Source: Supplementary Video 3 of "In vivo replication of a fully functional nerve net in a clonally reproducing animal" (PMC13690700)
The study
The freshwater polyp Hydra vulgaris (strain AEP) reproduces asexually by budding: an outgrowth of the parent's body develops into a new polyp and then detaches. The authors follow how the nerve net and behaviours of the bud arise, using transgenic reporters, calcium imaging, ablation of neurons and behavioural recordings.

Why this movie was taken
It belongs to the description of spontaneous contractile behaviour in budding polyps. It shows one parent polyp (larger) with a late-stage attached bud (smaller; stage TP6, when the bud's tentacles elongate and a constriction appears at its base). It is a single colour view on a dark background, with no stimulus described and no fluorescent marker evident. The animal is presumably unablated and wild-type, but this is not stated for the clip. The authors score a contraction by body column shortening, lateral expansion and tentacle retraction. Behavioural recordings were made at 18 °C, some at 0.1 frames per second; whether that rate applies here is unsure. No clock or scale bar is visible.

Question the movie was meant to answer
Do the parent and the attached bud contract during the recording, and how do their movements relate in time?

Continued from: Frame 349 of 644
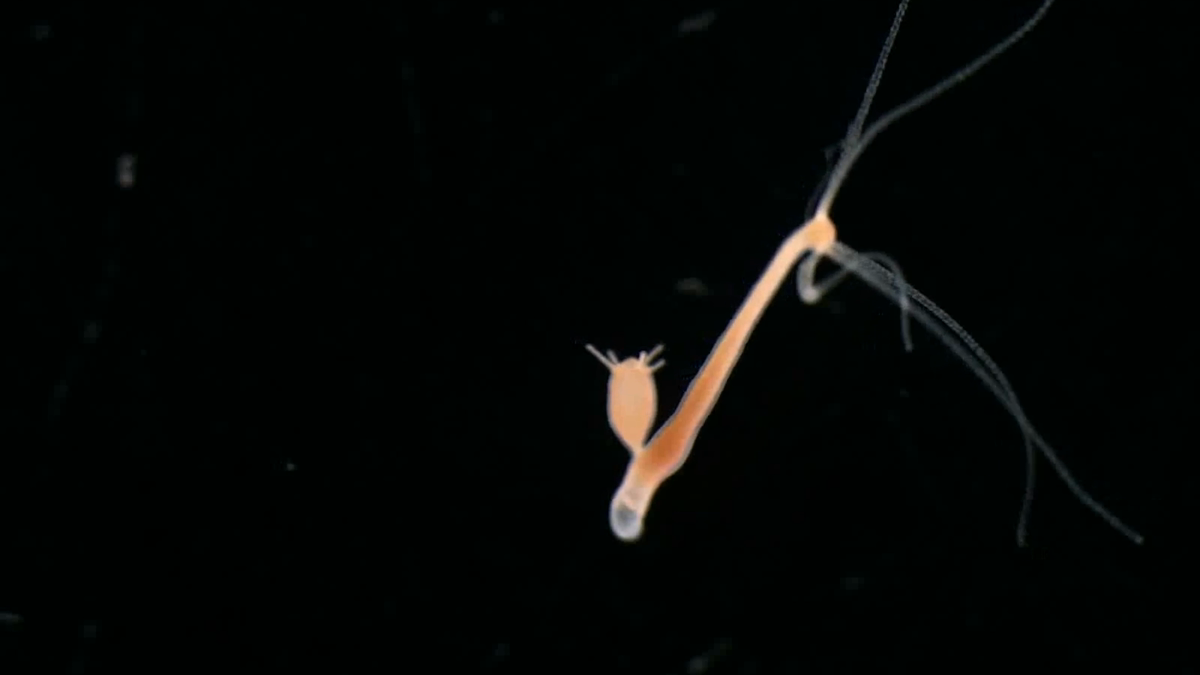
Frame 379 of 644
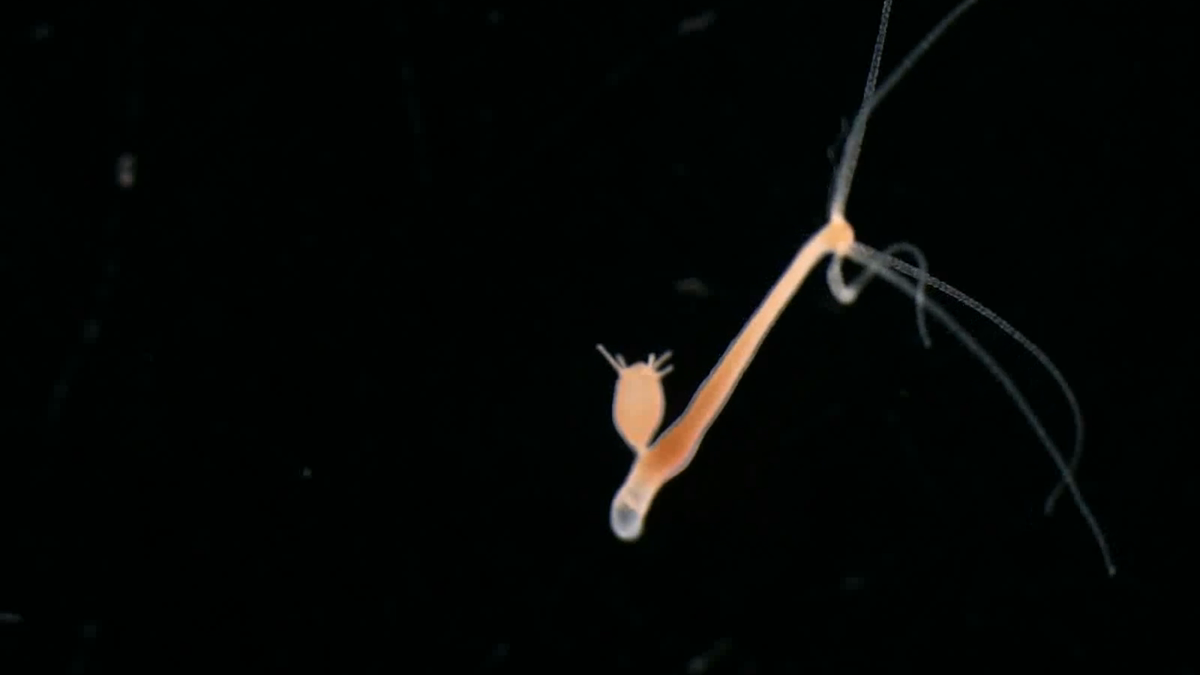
The bud rounds up further and loses about another 5% of its length, to about two thirds of its resting length, so its ectodermal muscle is probably still holding or building tone. Its head settles toward the junction and its column broadens in small, even increments, without the discrete steps seen earlier. That looks more like a slow creep than fresh contraction pulses, although weak pulses could hide in so small a change. Its tentacles remain out.

The parent again moves the opposite way: its column lengthens by about another 2% while leaning further over its fixed foot, so its longitudinal muscle is probably still relaxing. Its head travels about as far as the drifting particle, so the current alone could account for this lean, and the case for one-sided muscle activity is weaker than in the last interval.

The parent's tentacles move independently of one another. The outer forward tentacle swings against the drift, while the beaded one bows outward and its neighbour sinks footward. Local muscle probably contributes, but none visibly retracts, so there is still no sign of a parental contraction burst accompanying the bud's sustained contraction.

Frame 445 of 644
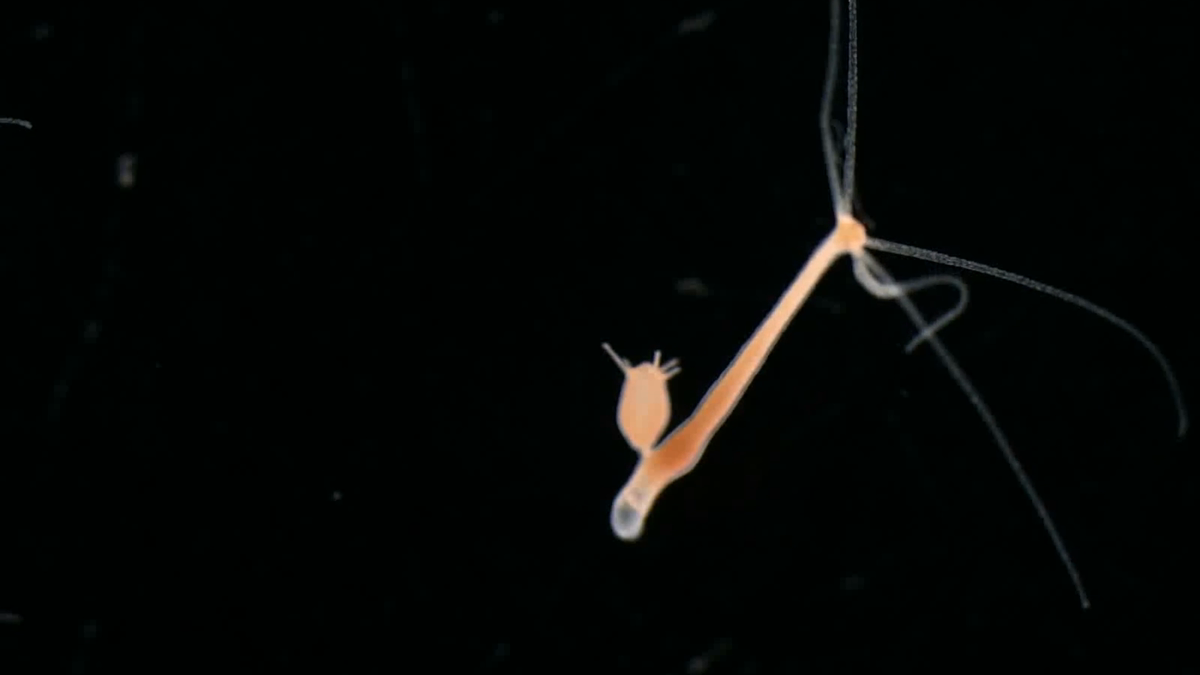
The bud keeps its shortened, rounded shape throughout, so its ectodermal muscle is probably still holding tone, or relaxation is too slow to show. The creep suggested in the last interval has stopped: column length and breadth change by only a few percent, and the bud tilts slightly in the direction of the parent's lean. Its widest part now lies a little nearer its base. The tentacles stay out, with no further step to suggest another pulse.

The parent lengthens slightly again, by 1–2%, and keeps its tentacles extended, so it still does not join the bud's contraction. Its column is already nearly straight below the head. Its head moves outward only about half as far as the drifting particle. The forward tentacles nevertheless turn toward the bud, against the drift, and the beaded one lifts, while another long tentacle sinks footward and straightens and the looped one swings down and opens its inner fold. Neither head rotation nor uniform flow would send them different ways, so local tentacle muscle or uneven flow probably contributes.

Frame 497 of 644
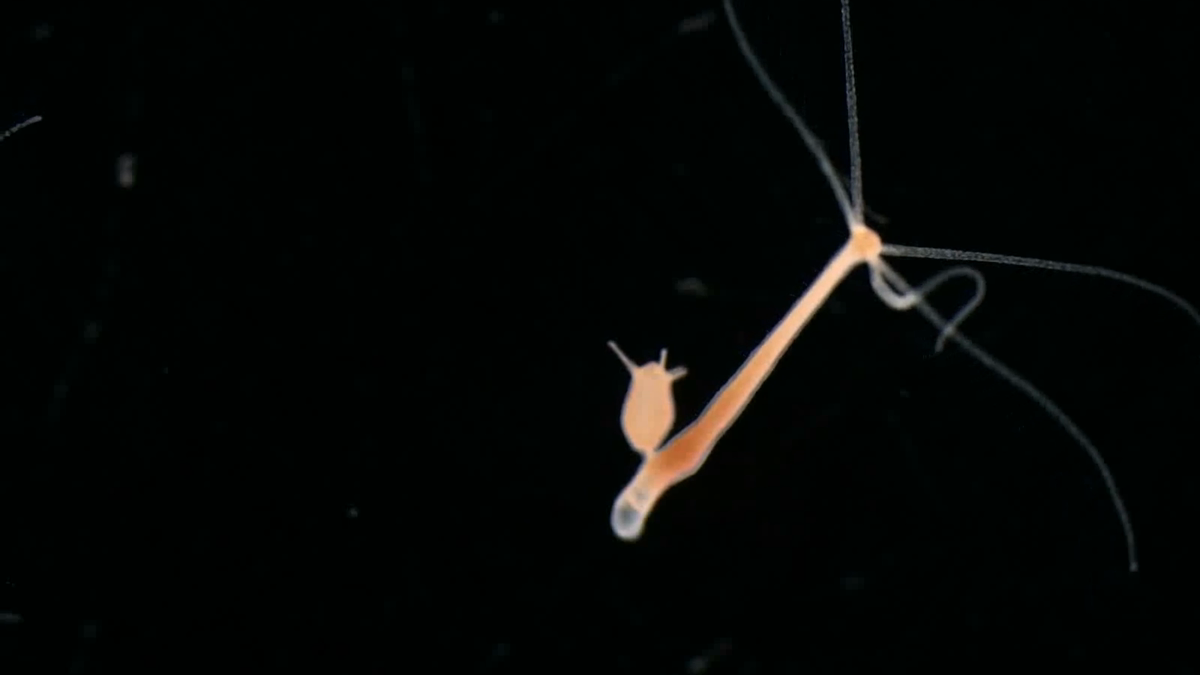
The bud holds its contracted shape, so its ectodermal muscle probably keeps up its tone without any visible new pulse. Its column stays short and rounded with the tentacles out, and it tilts only slightly with the parent. Any change in its length is too small to call relaxation.

The parent still does not contract: its head-to-foot length stays constant as it leans further over its fixed foot. Its head now moves about as far as the drifting particle, so flow could explain the lean, unlike in the last interval.

The parent's tentacles again move separately. One forward tentacle swings toward the bud's side, against the drift and most quickly mid-interval, while its neighbour mostly travels with the head. Head rotation or uniform flow would not separate them, so local tentacle muscle is likely. The long lower tentacle first bows outward while its tip stays behind, then the tip follows, as expected when water drag delays a movement led from nearer the base. The looped tentacle keeps its fold.

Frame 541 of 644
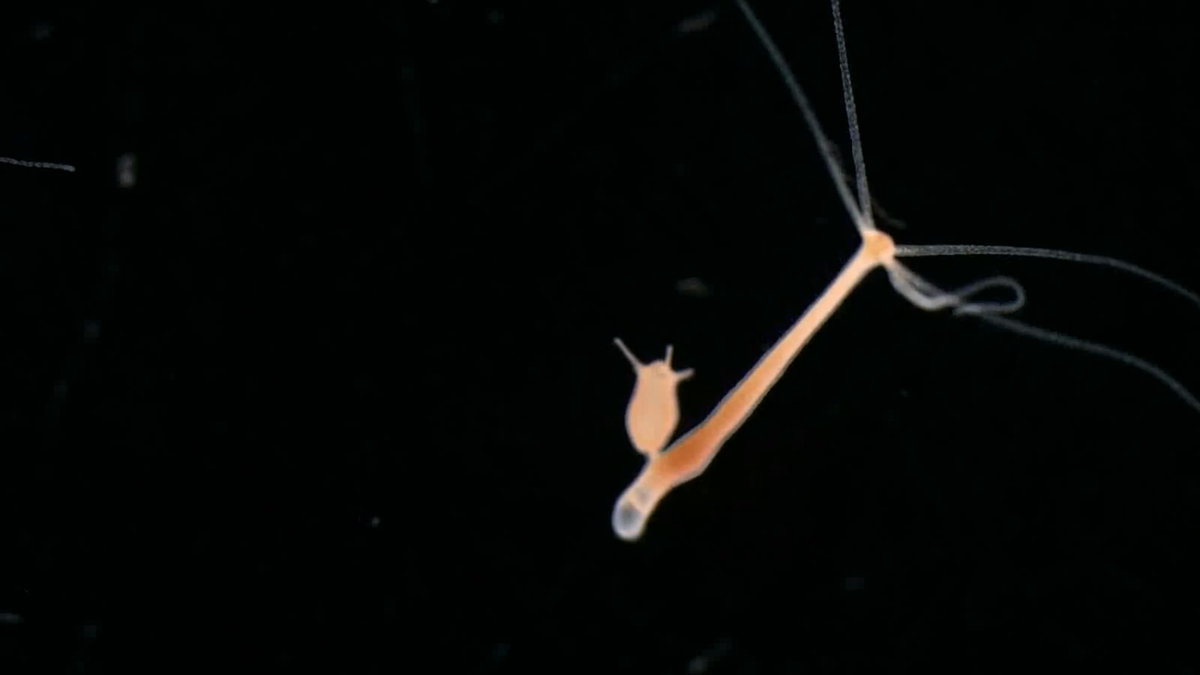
The bud begins to show slow relaxation: its column lengthens by about 3–4% and its head half narrows, while the part near the base stays broad and the tentacles stay out. Its ectodermal muscle is probably losing tone gradually, with no visible pulse. The change is small, so alone it could still be a slight rotation.

The parent still shows no contraction. Its column lengthens by one or two percent and thins slightly as it leans away from the bud, which fits continued extension by the endoderm better than movement out of the image plane. Its head moves less far than the drifting particle, so current could account for the lean.

The parent's two lower tentacles rise steadily toward the head, opposite to the turn expected from the column's tilt. The long one straightens and lifts with its outer part trailing, while the looped one opens its inner fold and draws its outer arms together. One forward tentacle again rotates toward the bud's side, against the drift. Local tentacle muscle, perhaps with uneven flow, probably drives this without recruiting the body column.

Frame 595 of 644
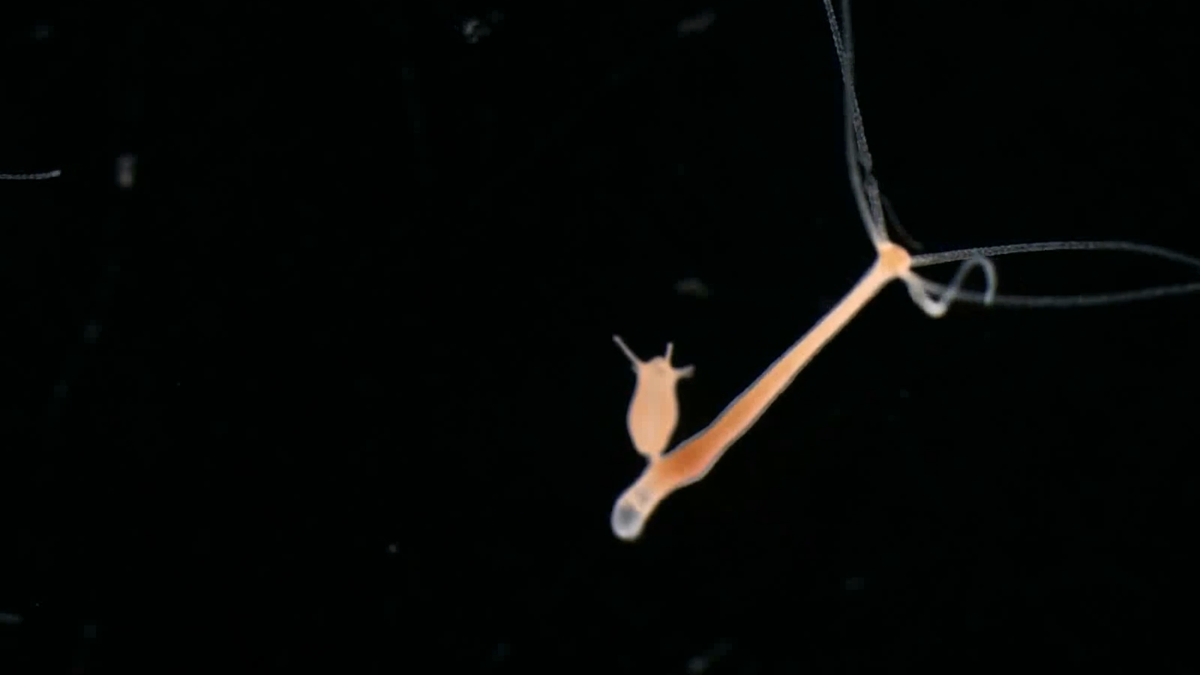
The bud is now relaxing: its column lengthens steadily by about 8%, without a step, and slims, its head half more than its base. Rotation would not be expected to lengthen and narrow it so smoothly, so its ectodermal muscle is probably losing tone, perhaps with endodermal circular muscle helping to extend it. It remains much shorter than before contraction.

The parent probably moves one tentacle by local muscle. Its looped tentacle barely changes for most of the interval, then abruptly draws in, the fold near its base sharpening and brightening as the loop becomes a compact arch. Such speed suggests longitudinal tentacle muscle, though some apparent shortening could be rotation. The column keeps its head-to-foot length and the other tentacles stay extended, so this did not recruit a whole-body contraction.

The parent's head moves less far overall than the drifting particle, so current could explain its lean. The forward tentacle swings back away from the bud's side, quickly at first, and the long lower one keeps rising. A filament at the edge of the field reverses late, against the particle. It entered the field only recently and is not the loose filament of my earlier notes, so it may be another polyp's tentacle.

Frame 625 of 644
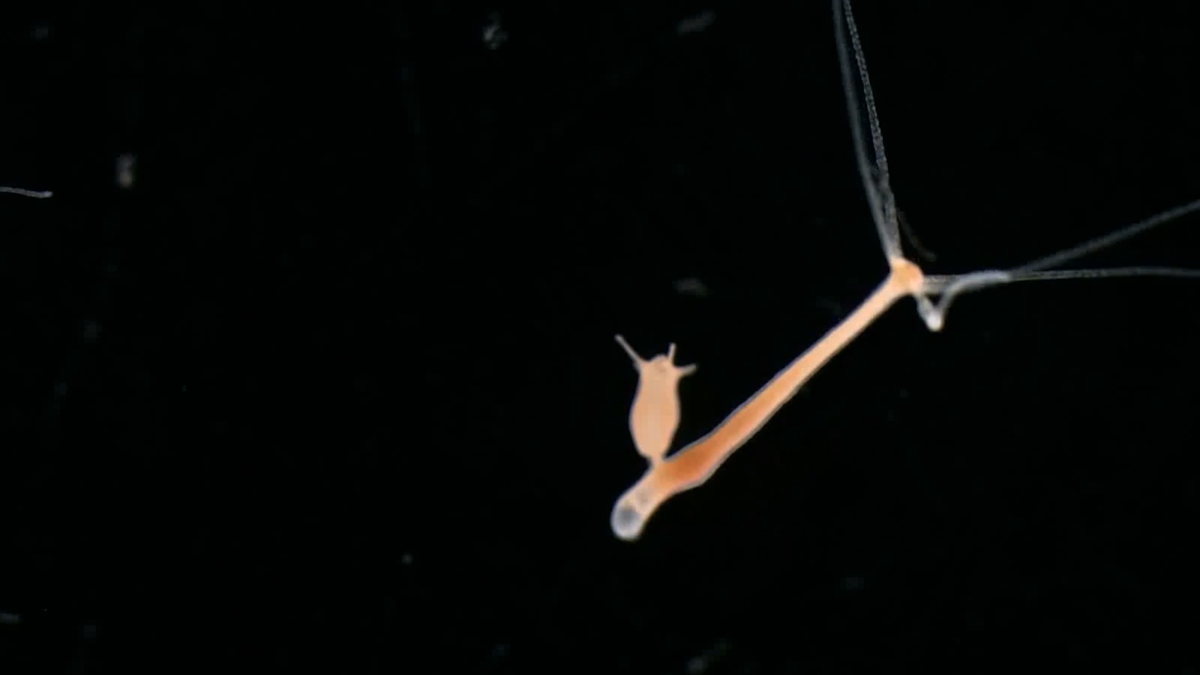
The bud keeps relaxing, lengthening by about another 5% and slimming slightly with its tentacles out. The extension seen in the last interval therefore continues at a similar slow pace, as expected if its ectodermal muscle is gradually losing tone. It still has well over a third of its shortening to recover.

The parent extends the outer part of its looped tentacle while the fold near the base stays tight and bright. The hooked arch flattens and its tip swings outward, so distal longitudinal muscle is probably relaxing while tone persists near the base. Rotation could also open the outline, and it weakens my earlier reading of the compact arch as shortening.

The long lower tentacle rises and crosses its neighbour, which sinks slightly. These opposite movements suggest local tentacle muscle, though flow may vary with depth. The parent's column keeps its length to within 1% as it leans, and its head moves about as far as the drifting particle, so there is still no sign of whole-body CB recruitment while the bud recovers.

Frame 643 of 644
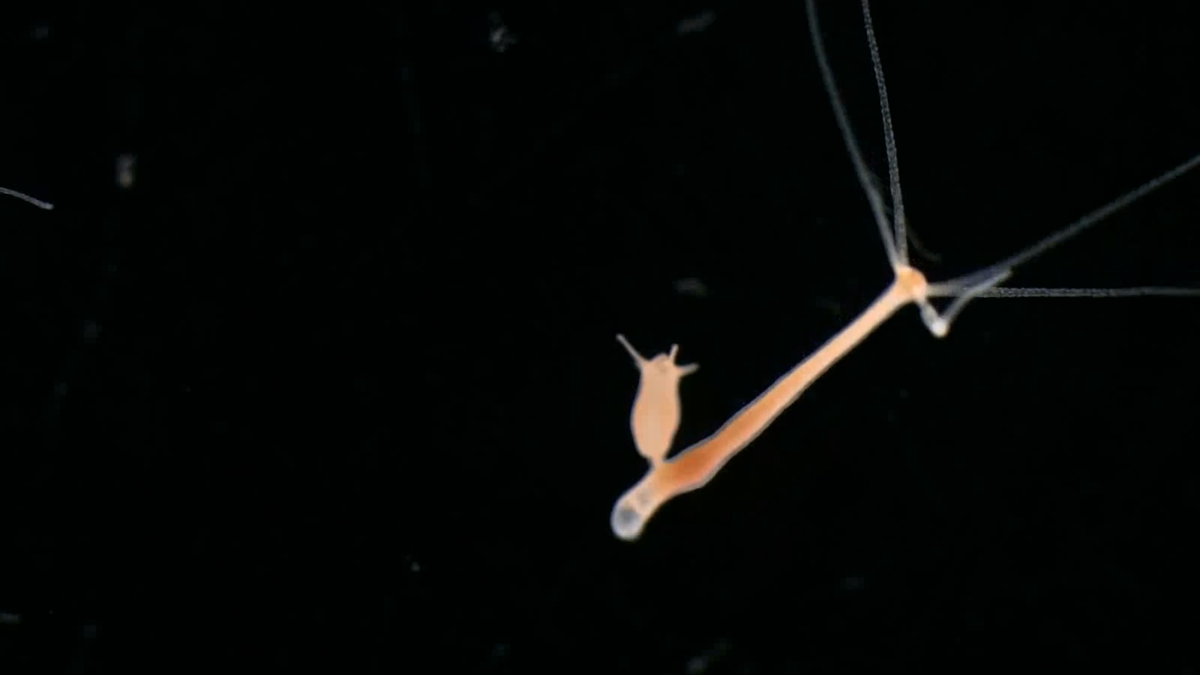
The bud ends the movie partly relaxed: its column lengthens by another 3–4%, so it has now recovered about half of the length it lost. It is still about a sixth shorter and clearly broader than before contraction, with the tentacles out, so its ectodermal muscle probably keeps some tone. The parent keeps its column length and extended tentacles as its head leans outward less far than the drifting particle, so there is again no sign of a CB burst.

The parent's forward tentacles spread steadily apart, one toward the bud's side against the drift and the other away. Its outer pair also separates as the long one rises and its neighbour sinks. Local tentacle muscle probably contributes, though flow may vary with depth. The looped tentacle's outer arch straightens into a V while the bright fold near its base persists, as if basal tone outlasts distal relaxation.

Overall, the bud contracted by about a third, at first in steps, and slowly half relaxed, with no matching shortening in the parent. The parent's own weak shortening came earlier and the bud did not share it. This shows that each body can shorten without visible matching by the other, but does not establish whether their nerve nets are separate.

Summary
In Hydra generally, bursts of contraction-burst (CB) neurons excite longitudinal muscle processes in the ectoderm, and the fluid-filled column shortens and widens. The movie has no clock, so times are frame numbers. The bud stayed long and slender to frame 281. Its column then lost about 14% of its length in a quick run of steps by 289, took a smaller step near 319, and crept on to about a third shorter and half as broad again by about 385. It held this shape to about 450, then lengthened slowly and slimmed, recovering about half of the lost length by 643. Its tentacles stayed out throughout.

The parent never contracted fully, but it changed length. It extended by about 8% from about frame 105 to 203, then shortened by about 5% in quick steps between 203 and 215 and by about 8% in all by 250, widening as it did so, before nodding. It re-extended from about 320 onward. It leaned progressively away from the bud on its fixed foot, partly by current, and its tentacles moved separately, probably with local muscle.

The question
The bud contracts once, partially and in steps: compare frames 271, 299 and 385. The parent's length changes by only about 1% while the bud drops, and the parent then lengthens while the bud tightens further. Conversely, the parent's weak shortening at 203–250 leaves the bud's length unchanged: compare 197 and 249. Each body can therefore shorten without a matching shortening in the other.

The limits are clear. The parent's event is weak and its tentacles stay extended, so it may not have been a CB burst. Another movie of the study shows a much stronger case: a parent draws up into a ball and its tentacles shorten while its attached bud stays elongated. The bud's contraction here began about 80 frames after the parent's began, so a delayed influence cannot be excluded from one pair of events. Nor can the movie show whether the nerve nets are separate.

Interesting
1. The bud seems to swell. If its column is round, its volume rises by roughly a quarter to a third between 271 and 497 and then holds, while the parent's upper column thins a little. Fluid may pass from the parent's gut through a still-open junction, or enter osmotically; a flattened bud turning its broad side would look similar. The broadening is certain, the volume gain less so. A dye in the parent's gut and a second viewing angle would test this. In adults, swelling is proposed to drive CB firing (PMC7452734), so swelling could also prolong the bud's tone.

2. The parent's weak shortening precedes the bud's contraction. A slow signal or strain could cross the junction, or this is coincidence. Confidence in a link is low. Many recordings should be cross-correlated, with gentle bending of the parent and simultaneous calcium imaging of both polyps. Late buds already have the innexin-2 peduncle neurons proposed as a pacemaker (PMC3882753), so ablating these in the bud would test for an independent rhythm.

3. One parental tentacle keeps a bright fold near its base through most of the movie (155, 329, 643) while its outer part opens and closes. Basal and distal muscle may be controlled separately, or the fold may be an injury or adhesion. The fold's persistence is fairly certain; active tone is not. Side-view imaging with a muscle calcium reporter, and relaxing the animal with anaesthetic, would separate these.

